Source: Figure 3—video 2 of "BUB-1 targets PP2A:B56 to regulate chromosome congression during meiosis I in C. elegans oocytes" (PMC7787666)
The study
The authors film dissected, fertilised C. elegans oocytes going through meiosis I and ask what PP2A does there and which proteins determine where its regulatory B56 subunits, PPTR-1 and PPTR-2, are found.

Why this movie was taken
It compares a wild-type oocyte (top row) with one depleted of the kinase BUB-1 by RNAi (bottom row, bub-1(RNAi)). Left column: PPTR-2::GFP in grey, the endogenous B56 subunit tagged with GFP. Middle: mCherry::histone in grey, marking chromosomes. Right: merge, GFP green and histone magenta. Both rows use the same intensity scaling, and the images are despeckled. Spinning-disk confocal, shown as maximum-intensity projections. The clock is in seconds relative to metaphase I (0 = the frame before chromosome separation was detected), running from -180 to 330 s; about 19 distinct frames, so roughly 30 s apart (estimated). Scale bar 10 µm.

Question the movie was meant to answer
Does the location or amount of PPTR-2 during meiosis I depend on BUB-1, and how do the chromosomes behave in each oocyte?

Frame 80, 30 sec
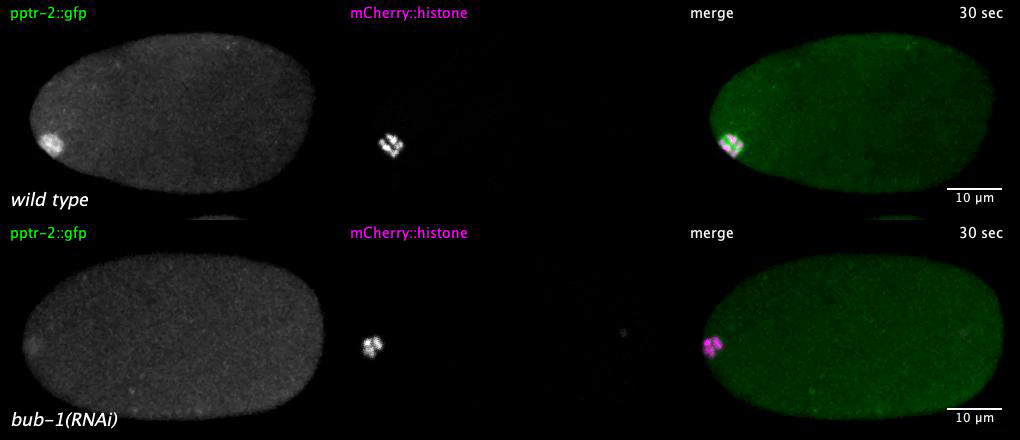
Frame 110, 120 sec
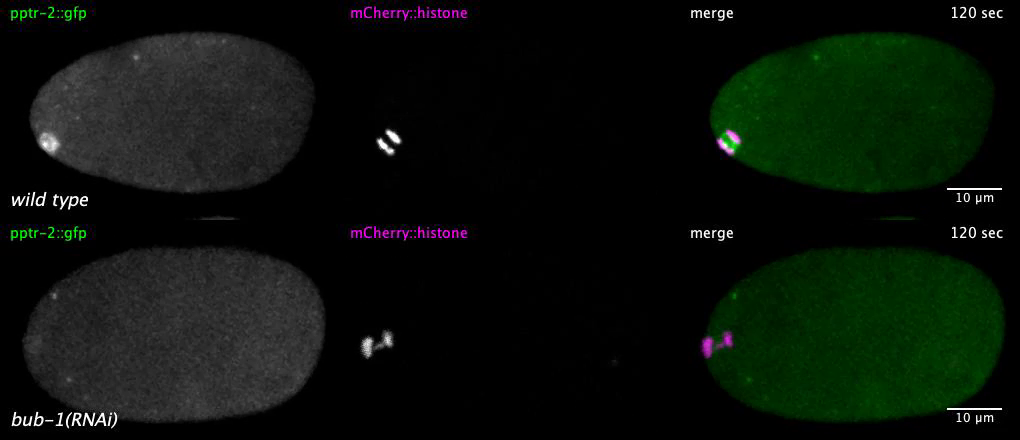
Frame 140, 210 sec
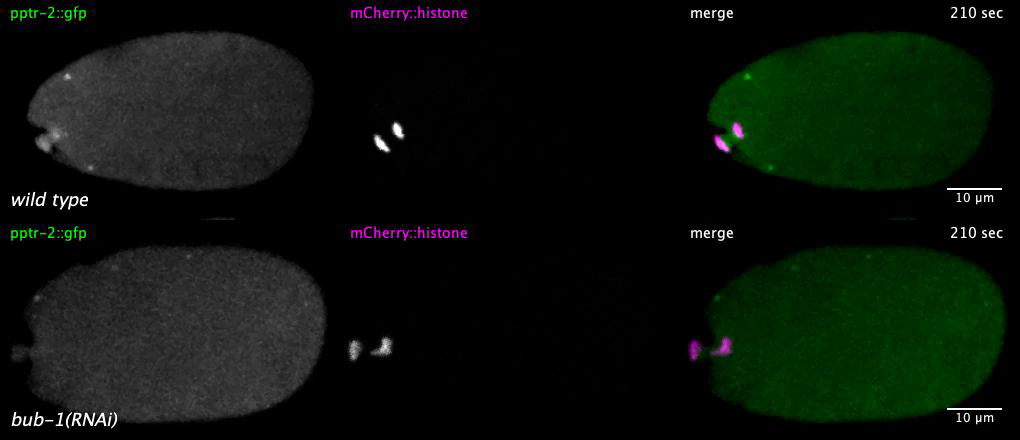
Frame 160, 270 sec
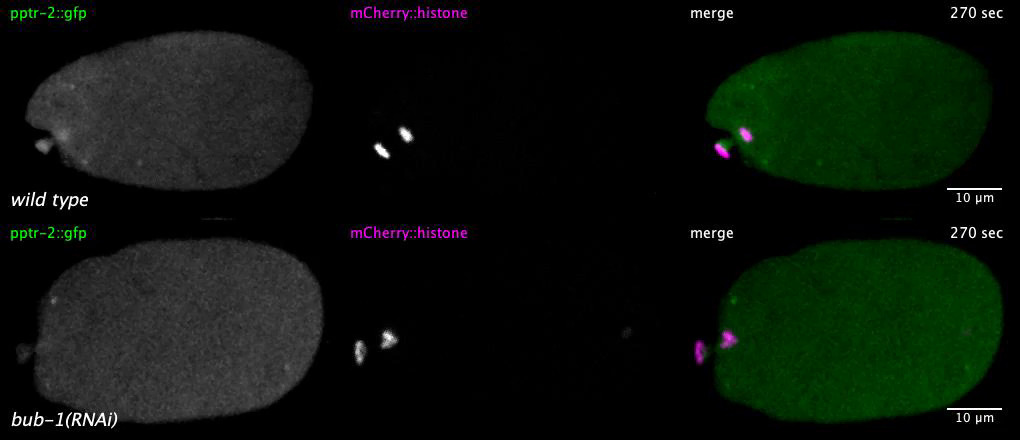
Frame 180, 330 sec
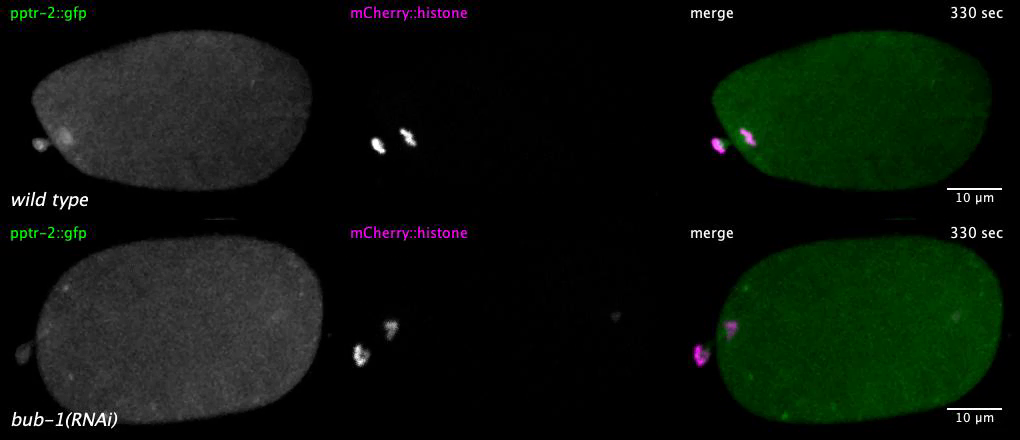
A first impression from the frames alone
The late chromosome separation in the depleted oocyte is largely sideways, and the sperm DNA drifts the same way. Seen: from 210 to 330 s the line joining the two depleted chromatin masses swings from nearly parallel to the oocyte's long axis to roughly 45 degrees. Their spacing along the original extrusion axis barely grows (about 5 µm by eye), so most of the late gain to about 7.6 µm is lateral displacement of the retained mass. The presumed sperm DNA at the far end shifts in the same lateral direction between 270 and 330 s, and the retained mass dims by 330 s. Inference: the oocyte may be rolling about its long axis, or streaming, beneath a polar body held outside, rather than elongating a spindle. This weakens Note 7's use of 7.6 µm as chromosome separation. Established knowledge: cytoplasmic streaming occurs in meiotic C. elegans oocytes.

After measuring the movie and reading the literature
Inner chromosomes swing sideways beneath the polar body
After the first polar body is pushed out, the chromosomes left in one BUB-1-depleted egg shift sideways near its surface, tilting the line to the polar body by about 33 degrees; normal eggs show similar tilts, and wandering sperm DNA does not show that the whole egg turned.

The tests that would settle the cause, 3D tracking with labelled microtubules and membrane, cannot be done: these videos are full maximum projections, registered with StackReg. What follows is projected motion.

In the one BUB-1-depleted oocyte, the reader's geometry is right. From 240 to 330 s the line joining expelled and retained chromosomes turns from 8° to about 41°, almost independent of threshold. Spacing along the long axis grows only from 5.3 to 5.7 µm, while the lateral offset grows from 0.8 to 5.1 µm. Relative to the outline, the retained set supplies about 60% and the polar body about 40%. The retained set stays close to the cortex while the ruffled anterior end smooths.

The sperm evidence is weak. Sperm DNA moves 2.95 µm the same way at 270-330 s, but moved 4.9 µm the other way at 60-120 s. In both other oocytes where it was visible during a swing, it moved opposite to the retained set. A cortical spot does not rise during most of the swing, then rises with the others in the last 30 s, so a roll is possible for the last step only. No coherent cytoplasmic flow was found; the method recovered an imposed shift, but on the same image, so this is limited evidence.

The swing is not particular to BUB-1 depletion. Among seven oocytes followed late enough, six swing at least 30° within 90 s, three wild type and three depleted; the main-movie wild type swings 19° in that time. Two results count against a broader story. Separation grows more than 1 µm during the swing in only three of seven and not at all in three. And the polar body moves too, opposite to the retained set in six of seven, so it is not simply a fixed post. Smaller tilts occur earlier as well.

The paper does not report this: Figure 3 stops at 210-220 s, and Figures 1, 4 and Figure 3 supplement 3 do not measure it. The nearest paper opened describes straight control spindles and bending after double depletions. An eggshell-embedded polar body and streaming that moves sperm are known, so the motion is unsurprising.

Conclusion: 7.6 µm is a valid projected distance, but here most of its late increase is lateral, so it neither proves nor excludes spindle elongation. Local movement beneath the cortex is the likeliest cause, by inference.

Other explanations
1. Whole-oocyte roll beneath a held polar body, about 15%. For: at 300-330 s a cortical spot (12 px), retained mass (7 px) and sperm (10 px) all rise. Against: at 240-300 s, most of the swing, the spot does not rise (y 78 to 80) while the retained mass rises 11 px; polar body moves too. Only one spot could be followed.
2. Streaming shared by sperm and retained mass, about 10%. For: streaming moves sperm DNA (literature). Against: in both other oocytes where sperm was visible during a swing (2 of 2: video 1 bub-1, video 4 WT) it moved opposite to the retained mass. Patch correlation found no coherent flow, though it recovered an imposed 8 px shift in 12 of 12 patches; that check reused one image, so loss of texture over 30 s is not excluded.
3. Spindle elongation or bending along a tilted line, about 25% as a contributor (not exclusive). For: distance grows more than 1 µm in 3 of 7. Against: retained mass does not go deeper here, and the swing occurs with no growth in 3 of 7.
4. Registration artefact, under 5% for the relative swing. StackReg was used, so absolute drift is unreliable, but a rigid transform cannot change the distance, and the outline tilts only about 2.5°.

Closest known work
Nearest: PMC10775986 (opened, passages). Same: late meiotic spindle geometry and chromosome separation in C. elegans, with myosin-driven bending. Differs: control spindles are reported to elongate straight; bending is in crosslinker double depletions and lateral swing of the retained set is not described in the passages read. Left as new: only the measured projected swing in 6 of 7 oocytes here.
PMC5603424 (opened, passages): first polar body embedded in the CPG eggshell layer; explains how the egg could move under it, no time course of tilt.
PMC11288632 (opened, passages): reviews meiotic streaming moving sperm DNA; accounts for the sperm wandering.
PMC10329006 (opened, passages): 4D tracking including the BUB-1 module; late tilt not found in the passages read.
PMC4966953 (opened, passages): streaming forces; different question.
PMC7571700 and PMC10569601 (abstracts in search only): membrane ingressions during polar body extrusion.

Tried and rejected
In-plane whole-oocyte rotation: outline tilts about 2.5°. Sperm drift as proof of shared motion: rejected by earlier wandering and opposite motion in 2 of 2 other oocytes. Chromatin loss: an earlier dip recovered. BUB-1-specific swing: wild type swings too. A fixed polar body: not supported, it shifts as well. A general link between swing and growing separation: not supported, 3 of 7. Coherent cytoplasmic flow: none found, with the limited check in a check. Fig 4 video 2 angles before separation come from splitting one chromosome cluster and were not used; outline of video 1 WT failed in a check (touching neighbour) and its outline-relative values in a check are less certain. At 400-420 s the video 4 WT oocyte may be leaving meiosis I.

